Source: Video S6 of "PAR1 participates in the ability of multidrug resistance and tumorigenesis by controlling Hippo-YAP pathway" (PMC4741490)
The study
The authors stimulate the receptor PAR1 in human gastric cancer cell lines with the agonist peptide TFLLR-NH2, and test whether Rho and YAP1 are involved in the cells' responses, including migration.

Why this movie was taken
It is one of a set of scratch-assay movies comparing agonist alone, agonist after the Rho inhibitor C3, and agonist after YAP1 knockdown. Here MKN74 cells, which express PAR1 endogenously, had YAP1 knocked down by siRNA and were then incubated with TFLLR-NH2. A near-confluent monolayer was scratched with a 200 µl pipette tip. Single panel, greyscale transmitted light, no fluorescent marker; black side bars are padding. Frame interval, duration and scale are not stated (still images in the assay were taken at 0 and 24 h).

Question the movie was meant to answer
Do the cells at the scratch edges move into the gap, and how far, over the recording?

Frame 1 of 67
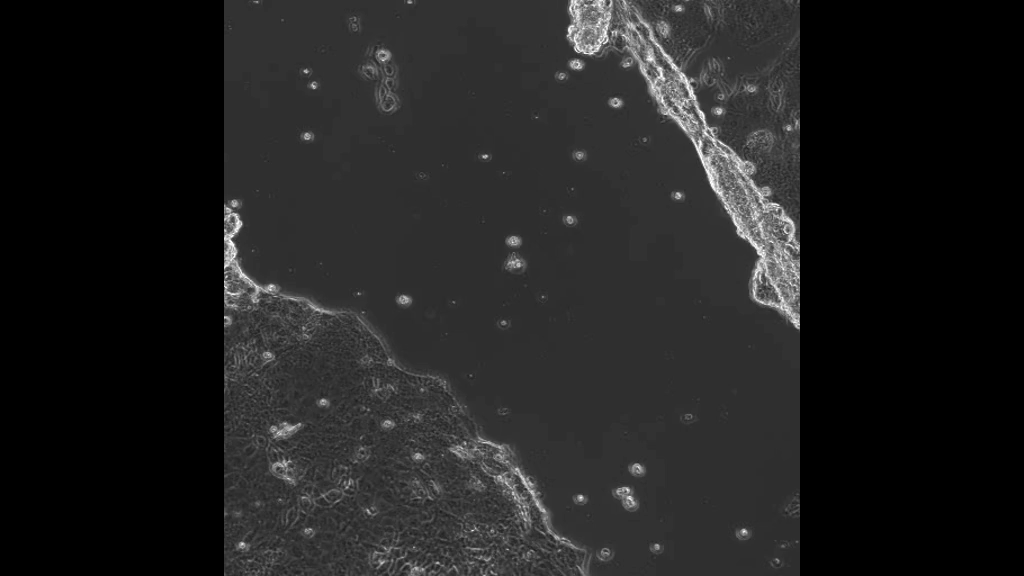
MKN74 gastric cancer cells form a cohesive epithelial sheet, and a pipette tip has torn it open. Cells at such a free edge normally lose contact on one side, extend actin-driven lamellipodia and pull their neighbours along through cell-cell junctions. PAR1 is a G-protein-coupled receptor; TFLLR-NH2 mimics its tethered ligand, so no protease is needed. In other cells, PAR1 acts through G12/13 and Rho to remodel actin and restrain LATS kinases, letting YAP enter the nucleus and drive TEAD-dependent transcription. Knocking down YAP1 asks whether stimulated migration needs that transcriptional arm, since Rho's direct effects on actin should remain. Neither the knockdown nor the signalling is visible here.

The wound looks fresh and wide open. The lower-left sheet is flat and tightly packed, with a mostly smooth margin and no obvious broad lamellipodia. The opposite margin is a thick, phase-bright rope, probably sheet that the tip peeled off and rolled back, held together by its junctions. Behind it, flatter cells border a second, much smaller bare patch that holds a few stretched cells, probably where the sheet tore as it rolled. That edge could therefore move by unrolling or retracting as well as by crawling. Rounded, bright single cells or remnants dot the gap, loosely attached or floating, and a few flatter ones may have survived the scratch.

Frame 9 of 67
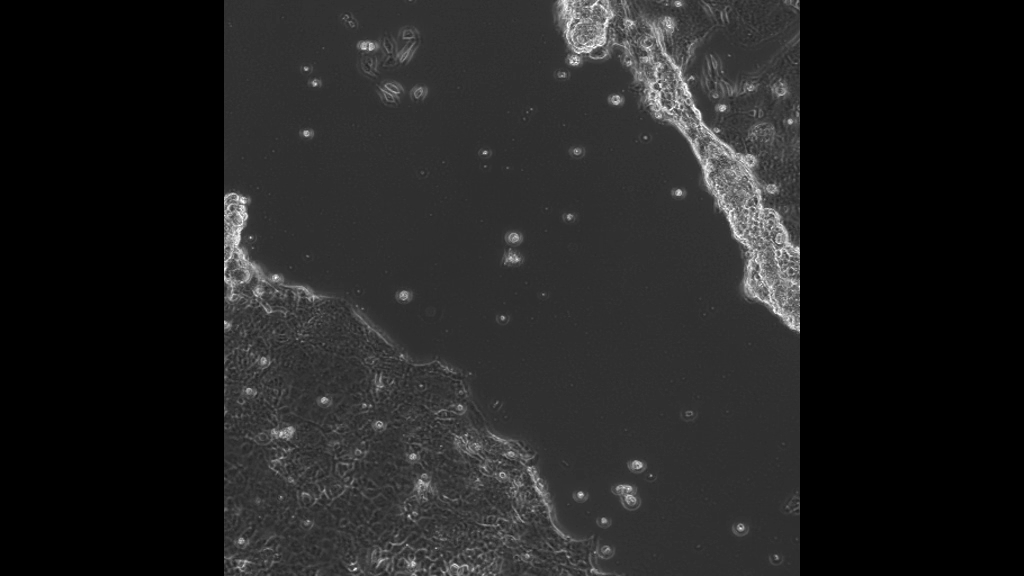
Both edges of the MKN74 wound have begun to move, each by only a few per cent of the gap, measured against bright round bodies that barely shift and so are probably settled rather than drifting. The flat sheet moves as a unit: its front stays continuous, with thin extensions at its corners, so junctions probably still hold neighbours together while lamellipodia pull. This early motion need not depend on YAP-driven transcription, since Rho and Rac can act on actin directly, but without the control movies its cause is open.

The rolled-up opposite sheet gains about as much ground, but in another way. Its taut outline becomes lumpy, cell borders stand out and fine projections appear on the gap side, suggesting that tension is relaxing and its cells are beginning to spread again.

The surviving cells in the gap are alive and motile: their chain loosens into separate cells, and one rounds up and becomes a tight doublet, probably a division. Another round cell, present at the start, had already split and flattened in the same way. Proliferation could therefore add to gap filling.

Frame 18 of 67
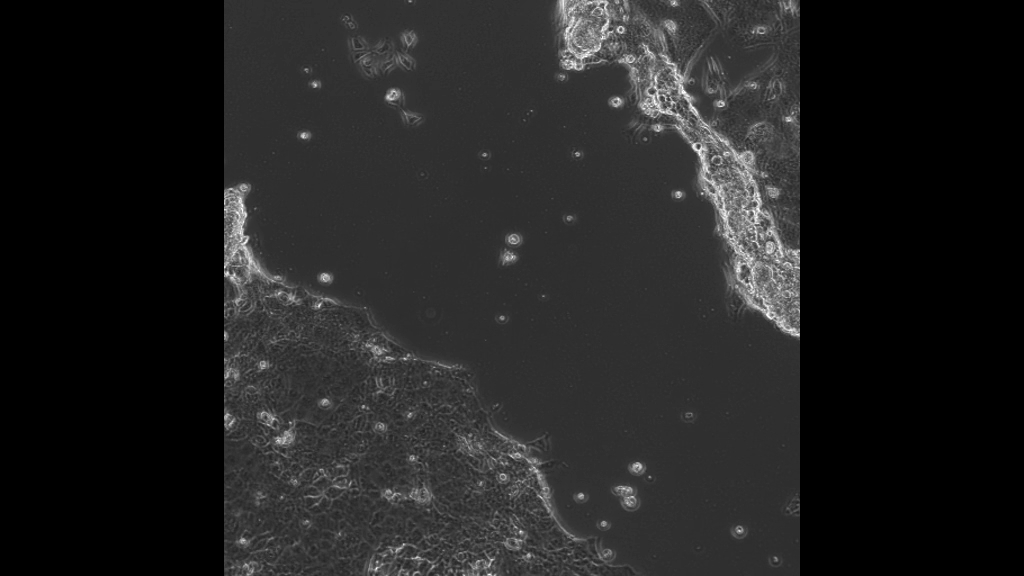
The MKN74 cells are now spreading out of the rolled-up edge. Thin, fan-shaped lamellipodia, scarcely visible earlier, widen at several places along its gap-facing side, and the bulk of the roll loosens into a knobbly, grape-like mass without moving much. This favours crawling out at the base over wholesale unrolling, with stiff tissue above probably lagging behind.

The flat sheet gains only a little ground, and unevenly. A notch in its margin fills and straightens into a taut line, perhaps an actomyosin cable pulling neighbours together, while one cell pushes a broad fan ahead of the front like a leader cell. The cells can therefore still protrude after YAP1 siRNA, though how completely YAP1 was lost is not shown.

In the gap, the doublet flattens into the surviving island, supporting the division I proposed. These cells draw closer together, and another rounds up, perhaps for mitosis. One round body slides steadily along the flat sheet's edge, so not every round body is settled.

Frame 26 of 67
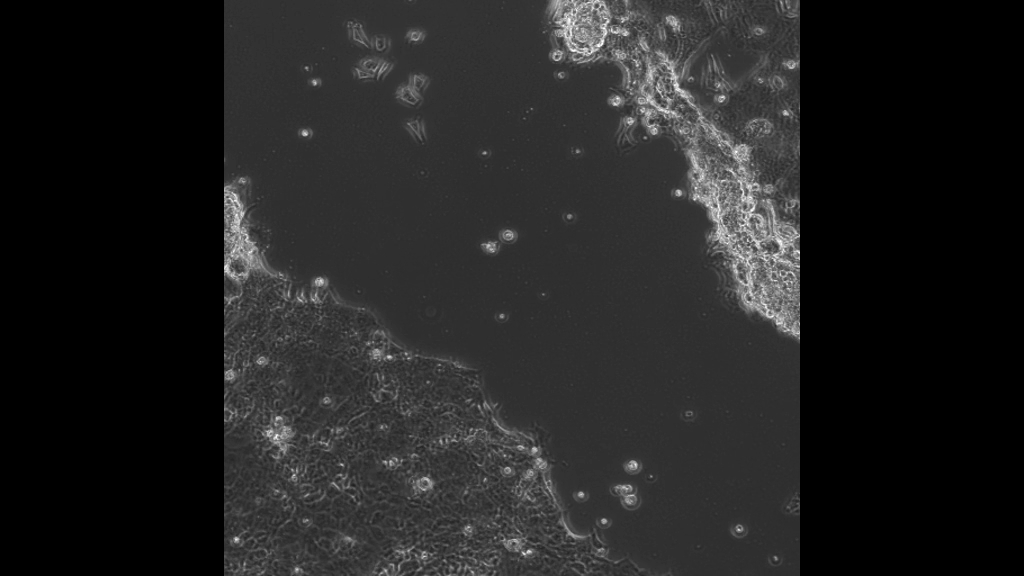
The roll's tension gives way over this interval. A smooth, taut, concave outline still spans its narrow middle until late, then breaks into ragged bulges as that stretch widens and creeps modestly into the gap. Its cells are probably re-spreading on the dish as the cable-like tension yields, so some loosening of the roll now accompanies crawling at the base. The fan beside the neck lengthens, while the clump at the upper end compacts into a ball, suggesting that cohesion there still outweighs spreading. Behind the roll, the surrounding cells close in on the small bare patch, whose open floor falls by about half.

The flat MKN74 sheet gains only a thin strip, and the leader-like fan no longer stands ahead of it, so that protrusion did not become sustained advance. With YAP1 siRNA the cells still protrude, but most of the wound stays open.

In the gap, the island loosens again. A stretched cell reaches from it to the rounded cell, which then flattens, leaving a pair. Recruitment explains this at least as well as the mitosis I suggested.

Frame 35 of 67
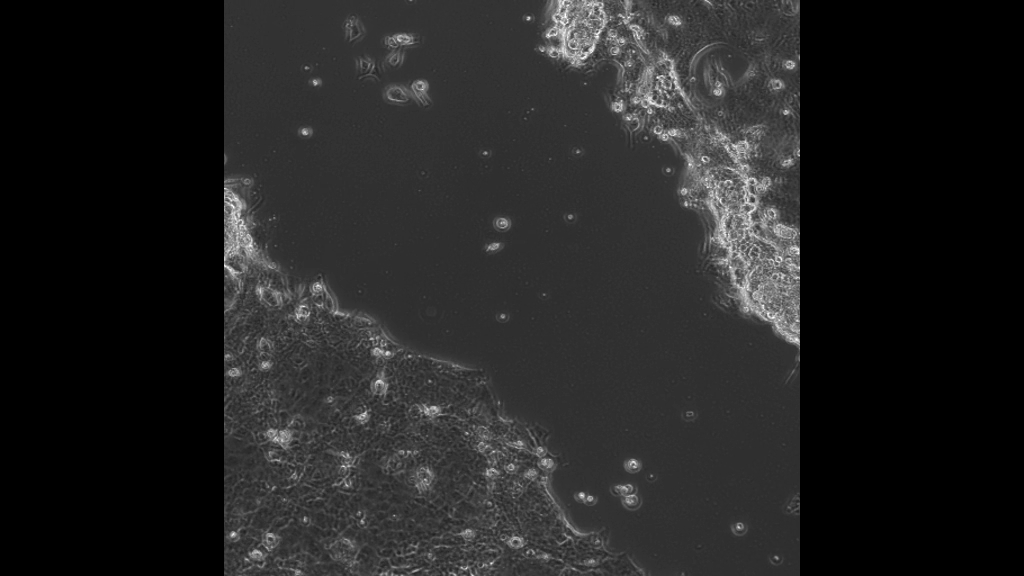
The MKN74 roll keeps yielding, mainly by spreading out in place. Its narrow neck loses its dense, phase-bright bulk and flattens, while the bright cable along its rear side persists for most of the interval and then fades near the neck. Thick clumps now sit on either side of a thinner bridge, so cells are probably giving up stacked contacts and rebinding the dish. Ruffled lamellipodia persist along the lower margin, but net gain into the gap is small. The fan beside the neck shrinks, then fine projections reappear there: protrusion cycles without sustained advance.

Behind the roll, the angular bare patch becomes a smaller, smooth-edged, nearly circular hole around its few stretched cells. Such rounding is typical of purse-string closure in other epithelia (PMC4510701), but crawling could contribute and no myosin is seen here.

The flat sheet has almost stalled. One shallow notch fills slightly, another stretch seems to slip back, and taut concave edges persist, as if tension balanced protrusion.

The gap cells are still motile: the outlying stretched cell moves back to the nearby pair, which then rearranges and partly separates. Another island cell rounds and becomes a doublet, probably dividing. Individual motility is therefore not producing directed closure.

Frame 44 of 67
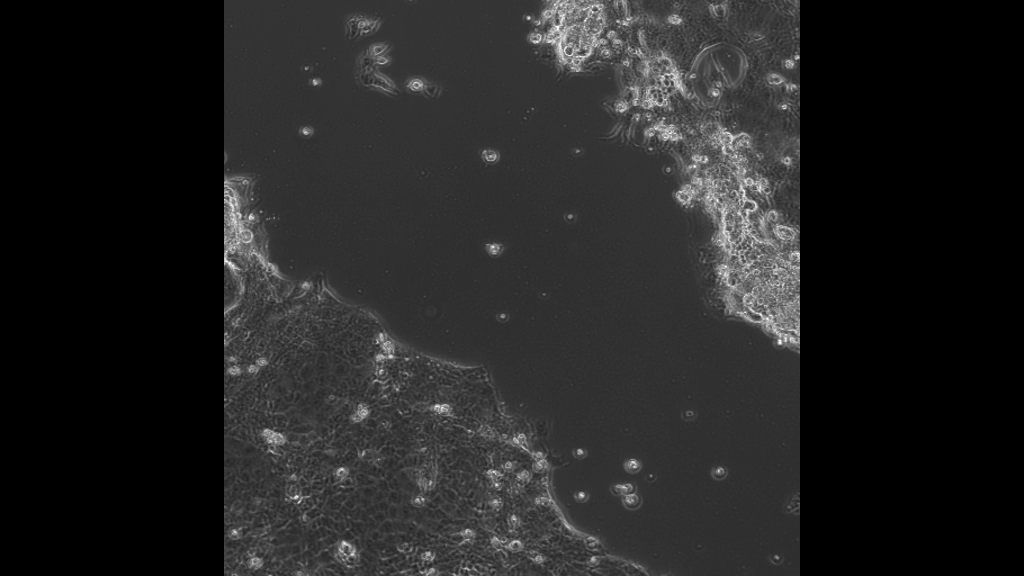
The MKN74 sheet is reorganising more than it is migrating. The flat side holds essentially the same front, with its taut concave edges intact, and only a shallow dip near its upper end smooths out. Just behind that stretch, loosely piled, bright cells disappear into a flatter layer, so they have probably spread or rejoined the monolayer. Other rounded cells persist as clumps on the sheet, perhaps extruded or dying cells that add no push to the front.

The roll makes the clearer gain. Its lower mass broadens a little toward the gap, onto ground its ruffled lamellipodia already occupied, as if the bulk were following its footholds. At the neck the rear cable is gone and new fans reach outward, so renewed protrusion follows the loss of tension. The round hole behind it goes on shrinking.

Island cells re-pair and stretch without a common direction. In the outlying pair, a rounded cell becomes a tight doublet, probably a division, and the three bodies then stack until they look like one round cell beside a flat one. Several round bodies shift far without spreading, and one joins another, which fits loose, passively drifting cells. After YAP1 siRNA, motility persists, but the wound remains mostly open.

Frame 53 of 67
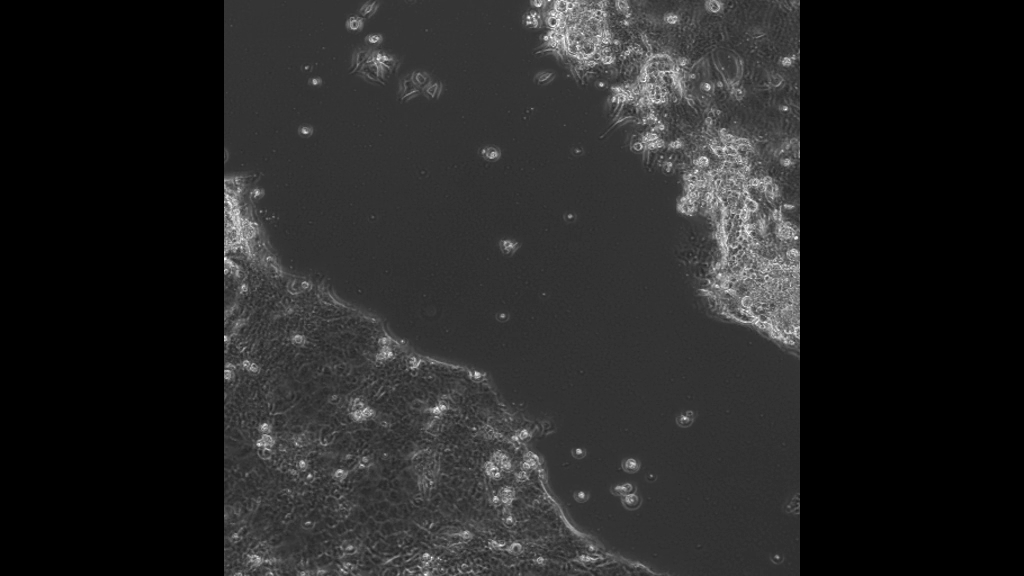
The MKN74 roll still makes the only clear gain. Its lower mass widens steadily toward the gap, following the ruffled lamellipodia spread at its base, and at the neck the fans lengthen into a thin process. Beside the upper clump, one edge cell stretches out, pulls free, rounds briefly and becomes a spindle on bare dish, so cohesion is loose enough for a cell to escape.

Behind the roll, the round hole is nearly filled: one side is covered as its stretched cells and the surrounding sheet spread together, leaving a small open remnant. The same knockdown population can therefore shrink a small, fully encircled gap while the main wound stays open.

The flat sheet remains stalled. Its taut concave edge persists and one margin cell holds out a small fan, while rounded cells on top gather into clumps without adding to the front.

In the gap, the round-and-flat pair spreads into three cells, probably the stacked trio separating rather than a new division. A clearer division follows nearby, where an island cell rounds up, becomes a tight doublet and settles onto the larger group. Cells after YAP1 siRNA therefore still spread and probably divide, but do not close the wound.

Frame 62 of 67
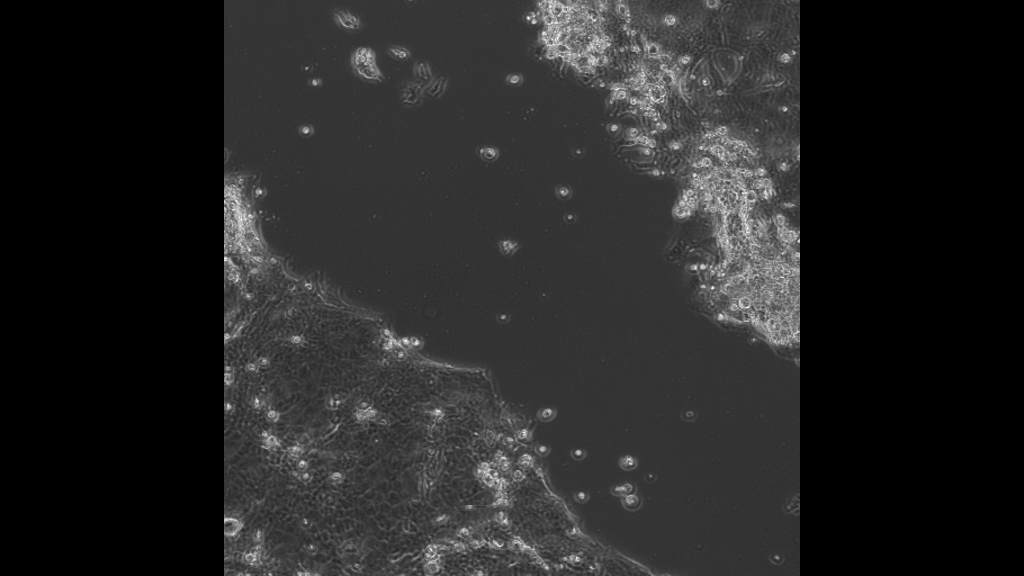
The MKN74 sheet still pushes out cell edges without moving its front. On the flat side the taut concave margin holds. Rounded cells on top gather into a long arc deep in the sheet, and others spill over the edge as a small cluster. These are probably loose, extruded cells collecting along folds, so the cluster is not a real advance. Behind the roll, the remnant of the round hole keeps its smooth rim and barely shrinks further, so closure there has slowed too.

At the roll's neck, the cell with the long thin process reels it in and rounds up, so that extension found no lasting grip, and broader ruffles spread beside it. Lamellipodia beside the lower mass reach a little farther, but its bulk barely follows.

The escaped spindle cell crawls slowly into the gap, alternately rounding and stretching. Another cell, long settled on the far side of the gap, glides farther and faster while staying round, probably drifting after detaching. An island group contracts into a compact cluster as a neighbour separates. After YAP1 siRNA, single cells remain motile, but the wound stays mostly open.

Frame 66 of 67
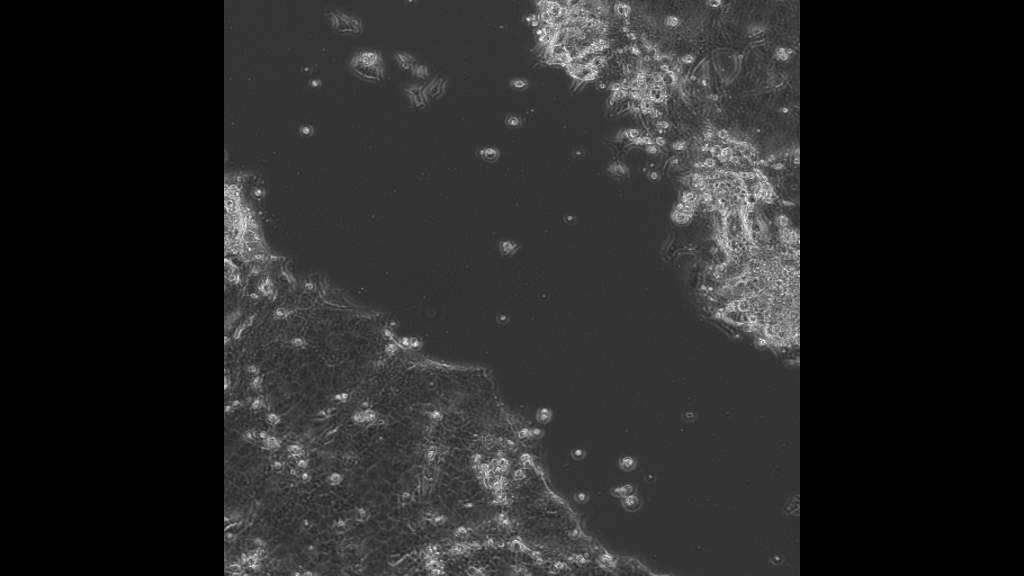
The roll is loosening enough to shed a cell instead of advancing as a sheet. At its neck, an MKN74 cell stretches into the gap while its rear stays attached, then pulls free, shortens and re-spreads as a small ruffled patch on bare dish. Its protrusion probably gained grip while its junctions or trailing adhesions gave way. Spiky projections also appear below the upper clump, but the lower mass scarcely advances.

The earlier escaped cell flattens, stretches and rounds again with little net travel, while another round cell shifts farther without spreading, probably drifting. In the island, one cell rejoins a neighbour and others fan out, without common direction.

The flat margin stays stalled, and the arc of rounded cells behind it becomes patchier but keeps its outline, as expected if loose cells are held along a fold. Near the recording's end, YAP1-siRNA-treated cells still protrude and migrate singly, but the wound remains mostly open. Attributing that to YAP1 loss requires the control movies.

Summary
A scratched epithelial sheet closes when edge cells protrude, grip the dish and pull neighbours through their junctions, while junctional and cortical tension resists. PAR1 probably feeds both direct Rho-actin control and YAP transcription, but neither is visible here. Times are frame numbers, as the interval is unknown.

At frame 1 the wound is open, with a flat MKN74 sheet facing a thick roll of peeled sheet. The flat sheet makes most of its advance by frame 18, including one leader-like fan that does not persist, and barely moves after frame 35. The roll gains ground more steadily, in the end nearly twice as much: lamellipodia spread at its base by frame 18, its taut neck gives way by frames 26–35, and its lower mass creeps forward through frame 53. From about frame 50 it sheds single cells. Behind it, a small bare hole rounds up and shrinks to a remnant. Island cells spread, regroup and probably divide several times, without common direction. Cells therefore keep protruding, but this produces little sustained collective advance.

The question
Yes, both edges move into the gap, but only a short way. The open area falls by about a fifth between frames 1 and 66; narrowing reaches about a quarter across the middle and lower wound and is about a tenth near the upper clump. Frames 1, 18 and 35 show the flat sheet's early gain and stall; frames 18, 35, 53 and 66 show the roll's longer gain, part of it from loosening of piled tissue rather than migration.

The movie gives relative distance but, without scale or duration, no speed. By the same area measure, the agonist-alone MKN74 movie loses about a third of its open area and the C3 movie about a tenth. That order would fit a contribution from YAP1, but each is one field with a different wound, and recording times may differ. Matched control-siRNA movies with and without agonist, and proof of knockdown, are still needed.

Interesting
The bare patch behind the roll becomes a smooth, nearly circular hole by frames 31–35 and keeps shrinking until about frame 53, leaving a small remnant at frame 66. Cells after YAP1 siRNA can thus shrink a small enclosed gap while the large wound stalls. In other epithelia, concave edges favour an actomyosin purse string and convex edges favour crawling (PMC4510701). Confidence is high for the shrinking hole, low for a purse string. Myosin imaging and cutting the rim would test it.

Bright rounded cells on the flat sheet cover about three times more of it at frame 66 than at frame 9, mainly by clustering. Extrusion, death, mitosis or settling debris could contribute. Rounded cells also build up with agonist alone, so YAP1 loss is not needed to explain them. Caspase and phospho-histone H3 reporters, compared with control siRNA, would test this.

The roll spreads after its taut outline breaks, while a concave stretch of the flat margin stays smooth for most of the movie. Tension may therefore limit closure more than protrusion does. Confidence is moderate for the roll's relaxation and low for an actomyosin cable. Laser cutting, myosin imaging and low-dose blebbistatin would test it; barrier-removal wounds would avoid the roll.

